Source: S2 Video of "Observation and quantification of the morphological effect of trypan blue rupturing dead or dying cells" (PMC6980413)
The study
The authors use bright field and fluorescence image cytometers to examine how the viability dye trypan blue acts on cultured immune cells, comparing it with the nuclear dye propidium iodide. Trypan blue is normally excluded from cells with intact membranes and enters membrane-compromised cells, colouring them blue.

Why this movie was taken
To record staining as it happens, at higher magnification than the 4X recording. Jurkat cells (human T lymphocyte line), stored at 4°C for 1 day so that some were dead or dying, were loaded into a counting chamber with one hole taped shut. About 10 µL of 0.4% trypan blue was placed on the open hole and diffused in. Single-panel colour bright field, Cellometer AutoM10, 10X; no fluorescence. A red circle marks selected cells, shown enlarged in the inset at right. The printed clock runs from 00:00:00 to 00:00:06, read as seconds; the text says about 6 s at normal speed, the caption about 8 s. No scale bar. The paper does not identify the bright patch or dark smudges in the background.

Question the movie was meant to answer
What, if anything, happens to the appearance of the cells when trypan blue reaches them, and how soon?

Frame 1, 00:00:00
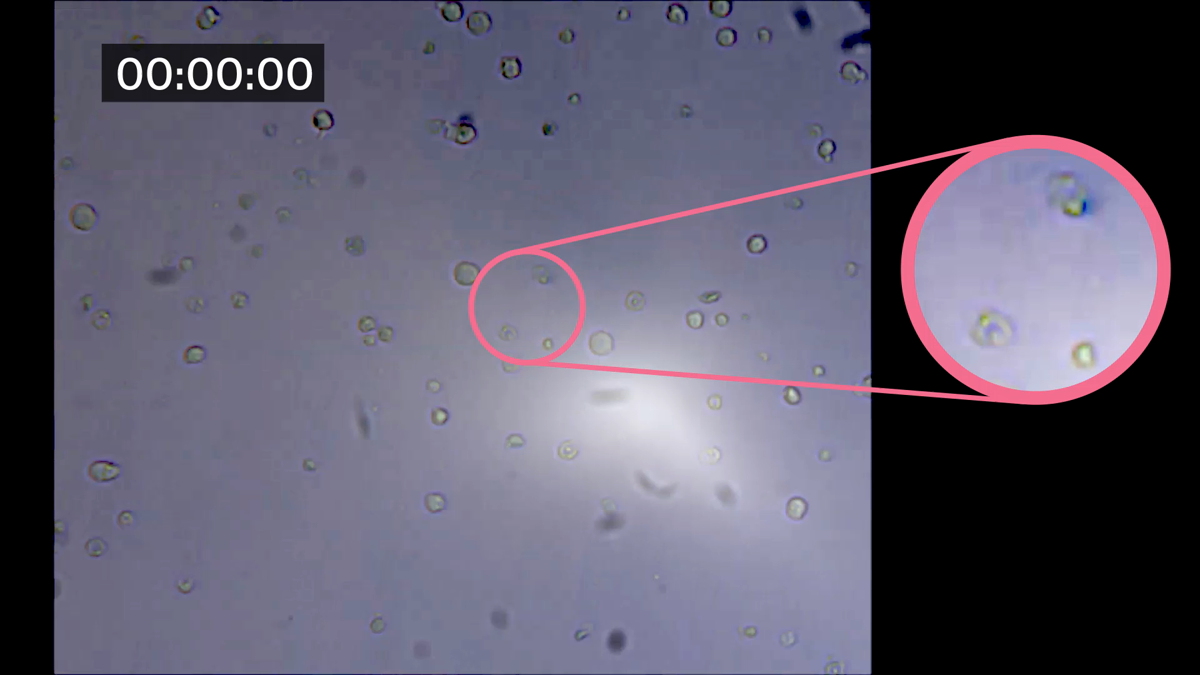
These are Jurkat T cells suspended in a thin chamber, where the plasma membrane decides whether each cell will stain. Trypan blue is a large, strongly negatively charged dye that an intact lipid bilayer keeps out. Once the membrane is breached, the dye can diffuse in and bind proteins, concentrating there until the cell is darker than the medium. A day at 4°C slows the ion pumps and drains energy reserves, so some cells have probably lost volume control or begun to die, giving a mixed population. The experiment asks what each kind of cell does when dye arrives from the open hole, and how quickly.

At clock zero the population already looks mixed. Some cells are round with crisp, refractile edges, as expected of intact lymphocytes, while others are small, faint or irregular, suggesting shrunken, damaged or fragmented cells, though focus also affects this. The three selected bodies fit the second group: a pale, ring-like cell, a small compact one, and an irregular one with a dark spot at its edge. That spot could be local dye or optical fringing. None is filled with dye, and no dye front is recognisable, so this is effectively the pre-staining baseline. Shape alone cannot show which membranes are open.

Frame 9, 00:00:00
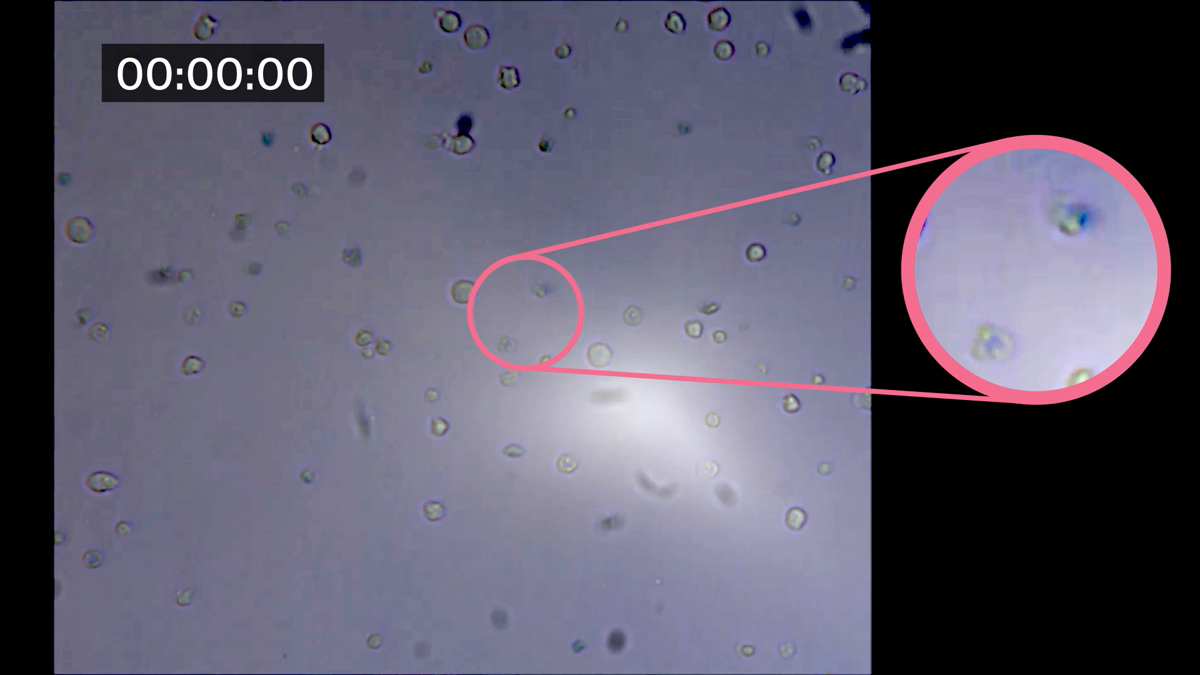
Trypan blue is now reaching the cells, and the population is beginning to split by membrane integrity. Within the first second, several small, faint bodies that were nearly colourless, most clearly those toward the left side of the field, darken into compact dye-coloured spots. Such rapid uptake suggests that their membranes were already breached during storage, so dye entered and bound intracellular protein as soon as it arrived; slow poisoning by the dye is less likely. The larger, refractile cells stay pale and keep their crisp edges, as expected if their bilayers exclude it.

In the selected group, colour at the edge of the irregular cell spreads slightly inward while its remainder stays pale, perhaps marking a local entry point or a dye-binding fragment. This favours dye over fringing, so the opening frame was probably not fully pre-staining. The ring-like and compact cells show no clear uptake. Most cells drift together, suggesting that bulk flow helps deliver the dye alongside diffusion.

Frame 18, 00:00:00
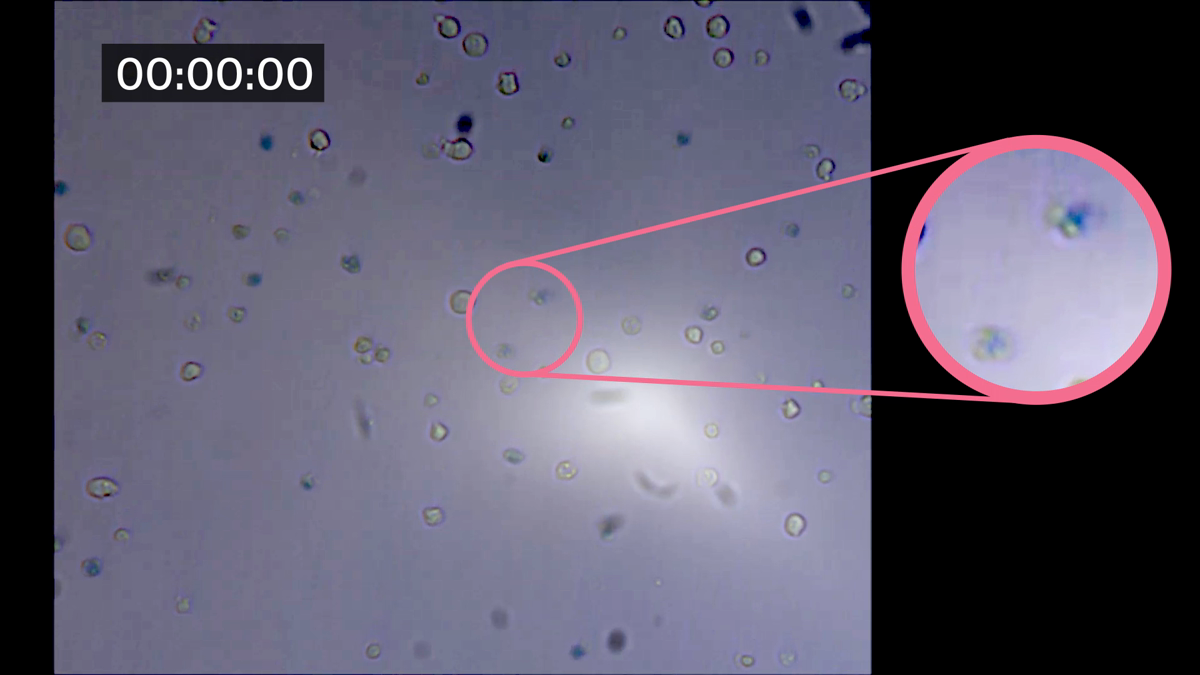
Membrane-compromised cells keep accumulating trypan blue, still within the first second. Several small bodies on the left, already tinted, deepen further, and a faint one near the lower left becomes distinctly dye-coloured. They darken more than the surrounding medium, which points to dye binding inside them, probably to protein, rather than simply equilibrating. A small molecule can diffuse across a lymphocyte in a fraction of a second, so this speed fits membranes that were already wide open. The uneven timing may reflect differences in leak size, binding sites or local dye supply.

In the selected group, the irregular cell's dye patch broadens modestly while its other lobe stays pale. The ring-like cell now has a tinted, mottled interior and a softer outline, so it is probably starting to take up dye, though slight defocus could contribute. The compact cell drifts out of the selection without visible staining. Large, refractile neighbours still stay pale, consistent with intact membranes.

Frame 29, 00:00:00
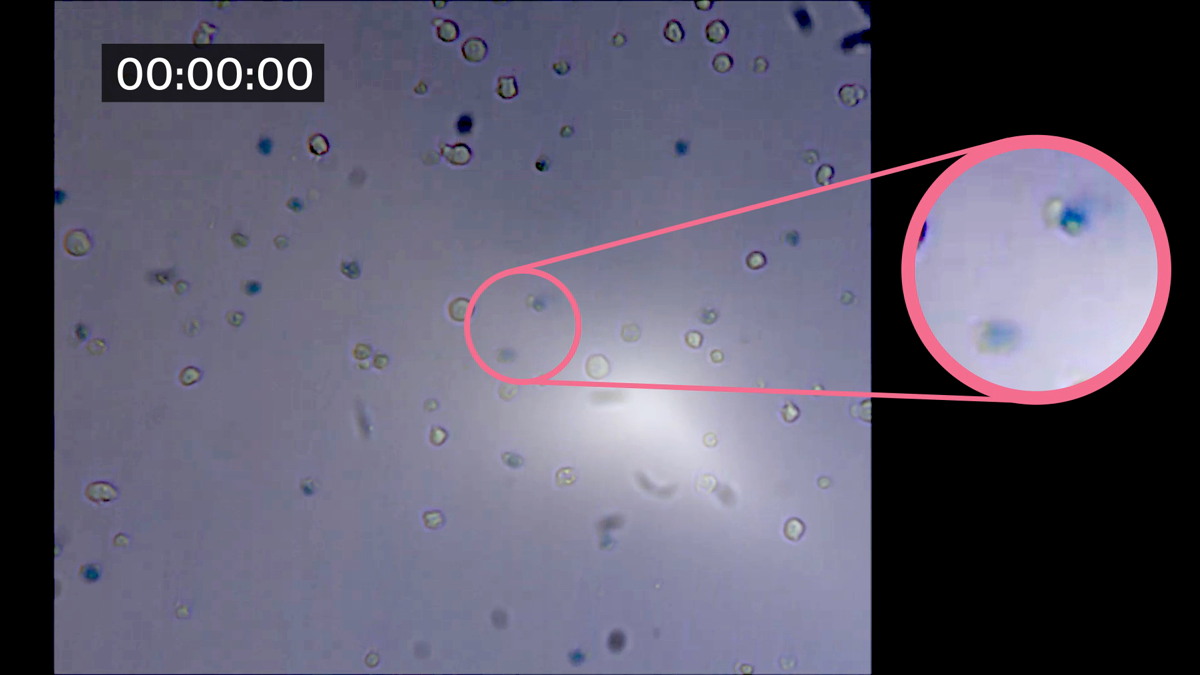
Trypan blue uptake is advancing in the leaky cells, and the lower selected cell is now clearly filling. Over about 0.2 s the formerly ring-like cell gains roughly 40% more dye signal while its tinted area grows only about a tenth, so its mottled interior becomes an even tint and its outline fades. A cell spilling its contents should lose dye or spread widely, so influx and binding, probably to protein, explain this better than structural collapse. The loss of the crisp edge may mean that the interior is hydrating or that refraction at the boundary is masked by dye.

The irregular cell also accumulates dye, which gathers into a darker, more compact spot beside the still pale lobe. That suggests binding to a dense, protein-rich region, or two adjoining bodies with different permeability.

Elsewhere, small bodies on the left deepen further, and a few on the right darken modestly, so uptake is not confined to one side. Large refractile cells remain pale, still consistent with dye exclusion.

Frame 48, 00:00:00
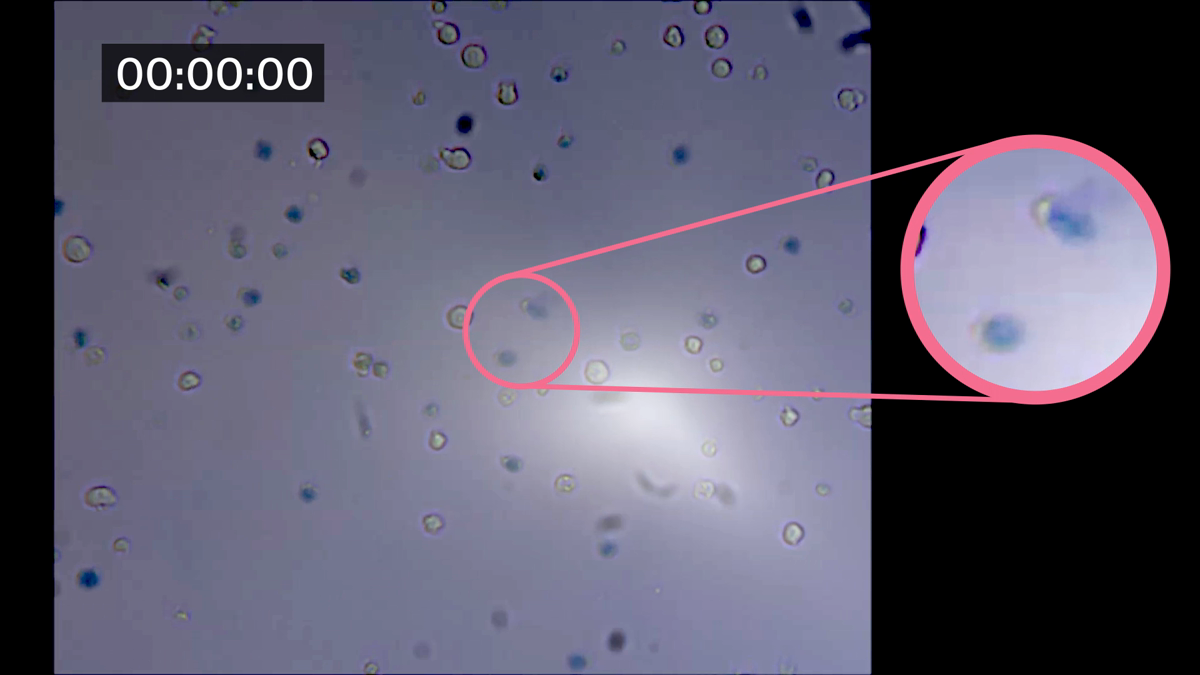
The irregular selected cell has switched from concentrating trypan blue to dispersing it, probably because its dye-bound contents are no longer held in a compact body. The dark spot first stretches away from the pale lobe, then abruptly broadens and pales late in the interval. More uptake would deepen it, whereas spreading with loss of peak density suggests swelling or protein escaping through a failing membrane. The adjoining lobe stays pale and recognisable, so whole-cell defocus is less likely, although tumbling of the stained part could contribute. Whether dye binding drives this failure or merely reveals it cannot be decided here.

The formerly ring-like cell keeps filling and is also broadening: over about 0.3 s its dye signal rises by some 70% and its tinted area by nearly a third, giving a rounder, more evenly tinted body without a crisp edge. Rising content means that uptake still outruns any loss. Other small bodies, on both sides of the field, also gain dye, while large refractile cells keep excluding it.

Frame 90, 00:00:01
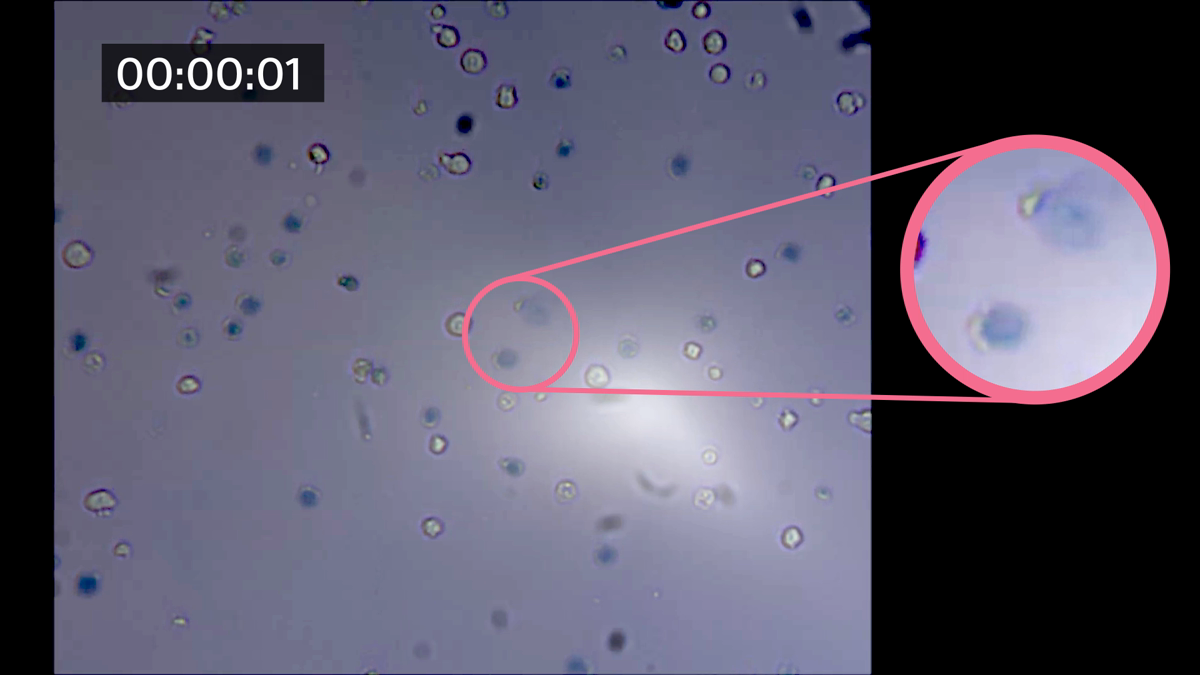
The irregular selected cell continues to come apart. Its dyed portion expands over about 0.7 s into a larger, paler cloud with a slightly denser centre, while the adjoining lobe dwindles to a small bright remnant. Peak density halves but the total dye signal falls by only about a sixth, so the dye-bound material is mostly spreading out rather than leaving. Freely dissolved proteins would probably disperse across this distance in about a second or less, so the lingering cloud is more likely a swollen mesh of dye-bound protein and perhaps chromatin, though defocus may exaggerate its softness.

The lower selected cell broadens by about a third while its total dye still rises, so its slight paling reflects expansion rather than loss. A pale crescent becomes clear on one side.

Small bodies on both sides keep gaining dye, while a few already stained ones become broader and paler, so staining followed by swelling is not unique to the selected pair. Large refractile cells still exclude dye. Without a dye-free comparison, trypan blue could be causing this breakdown or only revealing it.

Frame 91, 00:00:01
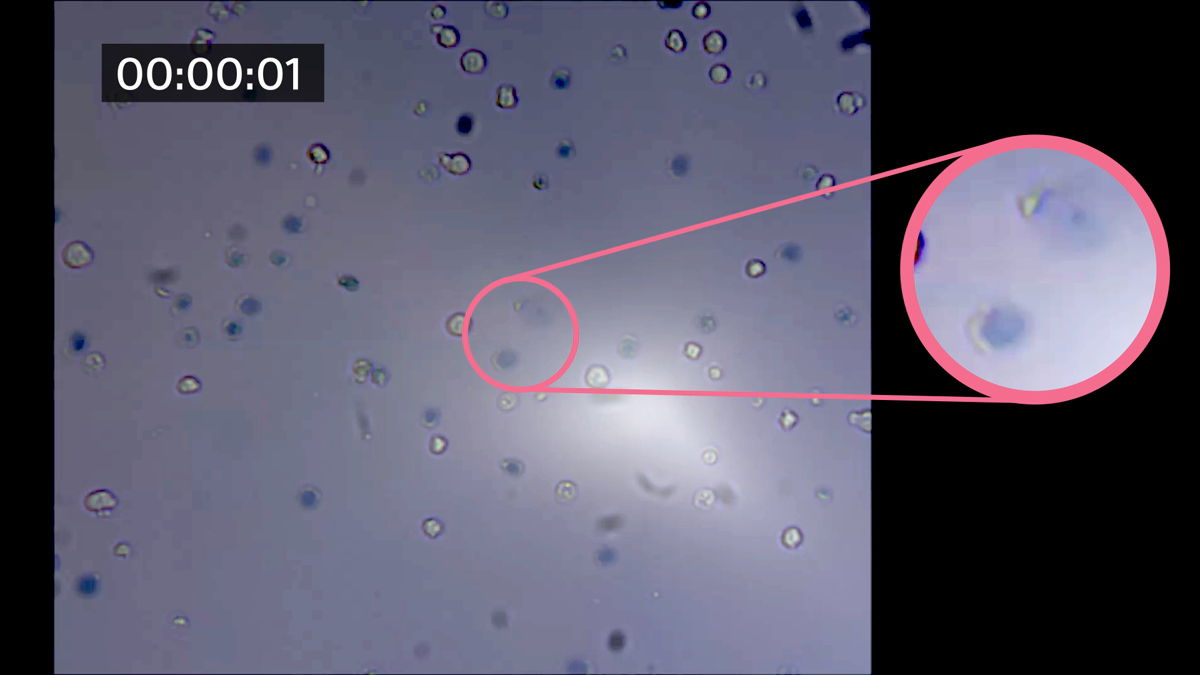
The cells show no resolvable biological change in this step. Only about a sixtieth of a second passes, too short for protein to diffuse across a cell, and the paling and smoothing of many stained bodies at once coincides with a full-picture refresh of the recording. The irregular selected cell should therefore not be read as losing its contents in one burst: its cloud still surrounds a small denser speck, beside the refractile remnant.

The refreshed picture shows more reliably where the pair stands after about 1.5 s. The irregular cell's dye-bound material is now a faint, broad haze, reached through the spreading of the preceding second, whereas the lower cell holds a compact, evenly tinted body with its pale crescent. Because the two share nearly the same dye environment, the difference probably reflects how damaged each was or how tightly its contents are held. Large refractile cells still exclude dye.

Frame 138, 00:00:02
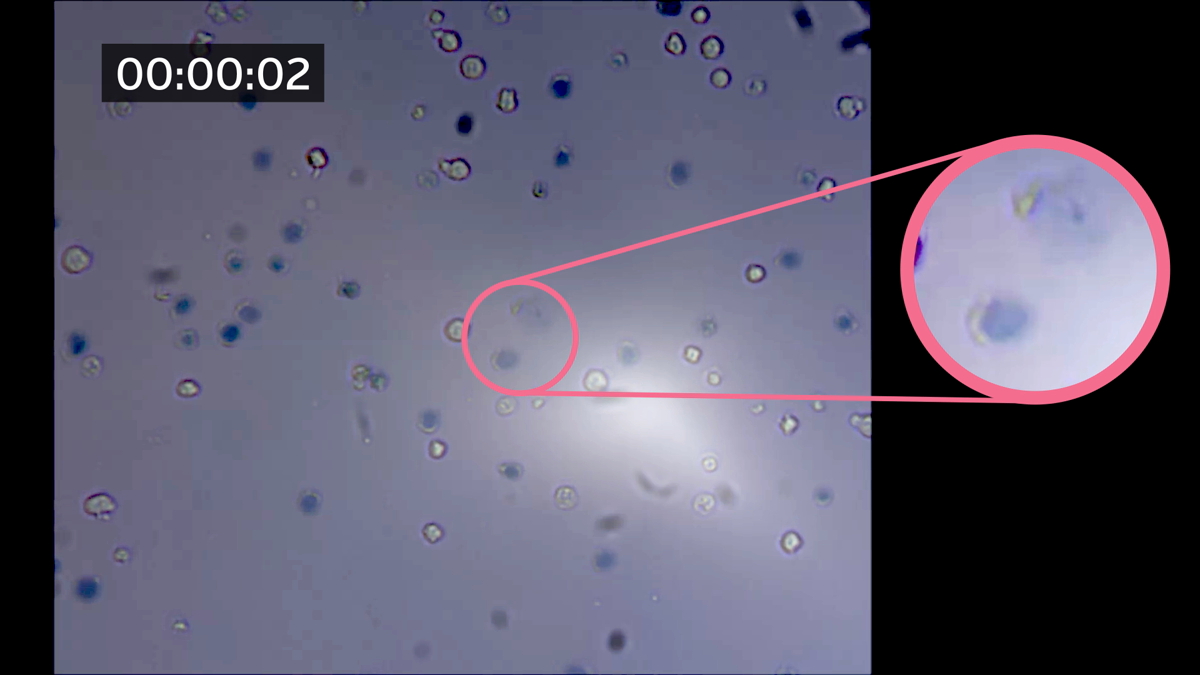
Trypan blue staining continues across the leaky population, while the selected pair holds steady. Over about 0.8 s, several bodies left of the pair and near the upper edge darken into compact, strongly dyed spots; some double their dye signal. The surrounding medium hardly changes tint, so these late cells probably have smaller leaks or unfilled binding sites rather than a sudden rise in dye supply. In several, a dyed core fills first inside a paler ring, as a nucleus inside cytoplasm would, though no marker identifies either. A few already stained neighbours instead become broader, more even and softer-edged, again suggesting that swelling follows uptake.

The irregular selected cell keeps its faint haze around its speck, beside the refractile remnant, with almost unchanged total dye. Some dye-bound material, perhaps aggregated protein or chromatin, therefore resists rapid dispersal. The lower cell stays compact with its pale crescent, so staining is not inevitably followed by rapid loss. Large refractile cells still exclude dye despite sharing the field, consistent with intact membranes.

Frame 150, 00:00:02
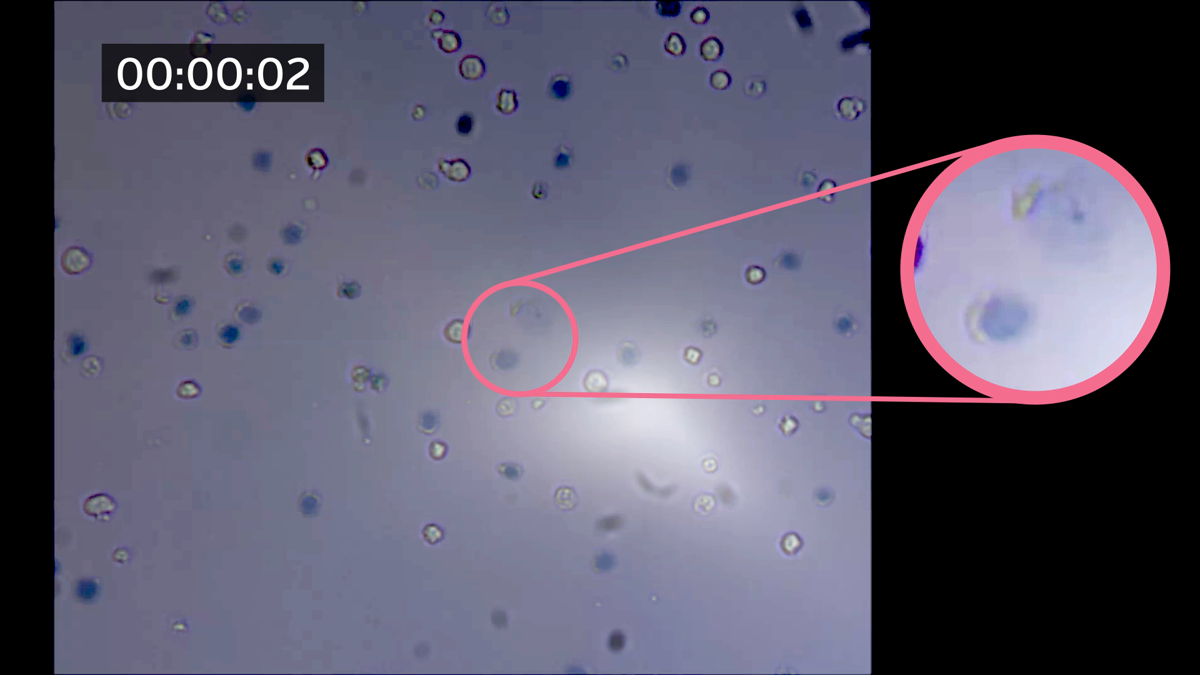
The cells change little over this fifth of a second: the leaky and dye-excluding groups stay as they were, and a few bodies on the left that were already filling gain slightly more dye. In the irregular selected cell, the faint haze and its denser speck hold their position and extent beside the refractile remnant. This modestly fits material held together, perhaps a loose mesh of chromatin or aggregated protein carrying bound trypan blue, although so short an interval is a weak test against slow diffusion.

The lower selected cell also keeps its evenly tinted body and pale crescent. Its dye uptake may be near balance with binding and any slow loss. Large refractile cells still exclude dye.

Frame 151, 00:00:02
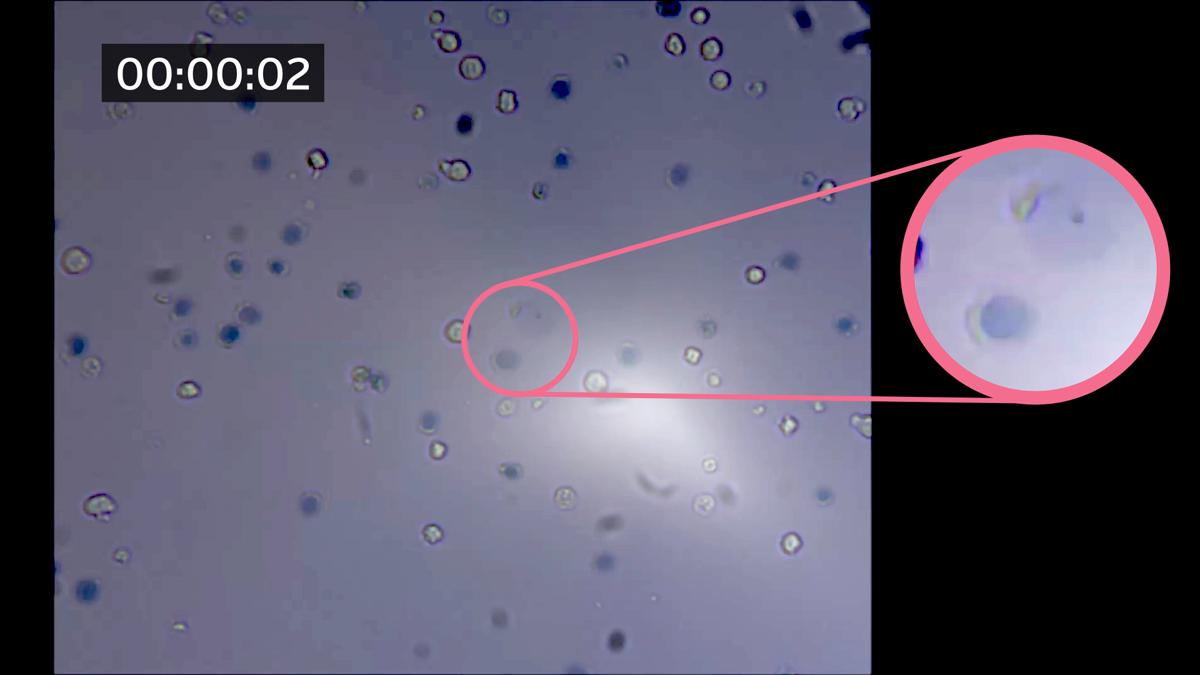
The cells show no resolvable new event, because only about a sixtieth of a second passes and the abrupt paling of the haze and of several stained bodies comes with a refresh of the whole recording. Dye-bound protein could not leave a cell that fast.

The clearer picture is still informative about the state at about 2.5 s. In the irregular selected cell the haze is fainter than it was a second earlier, so its dye-bound contents have thinned gradually, while the small speck and the refractile remnant stay in place. Slow thinning fits material that is loosely held and escaping, with the speck as a denser residue.

The lower selected cell keeps its tinted body. It and several neighbours to the left carry a pale rim or crescent beside the dyed body, which may be a permeable nucleus beside residual cytoplasm or membrane, though no nuclear marker tests this. Large refractile cells still exclude trypan blue.

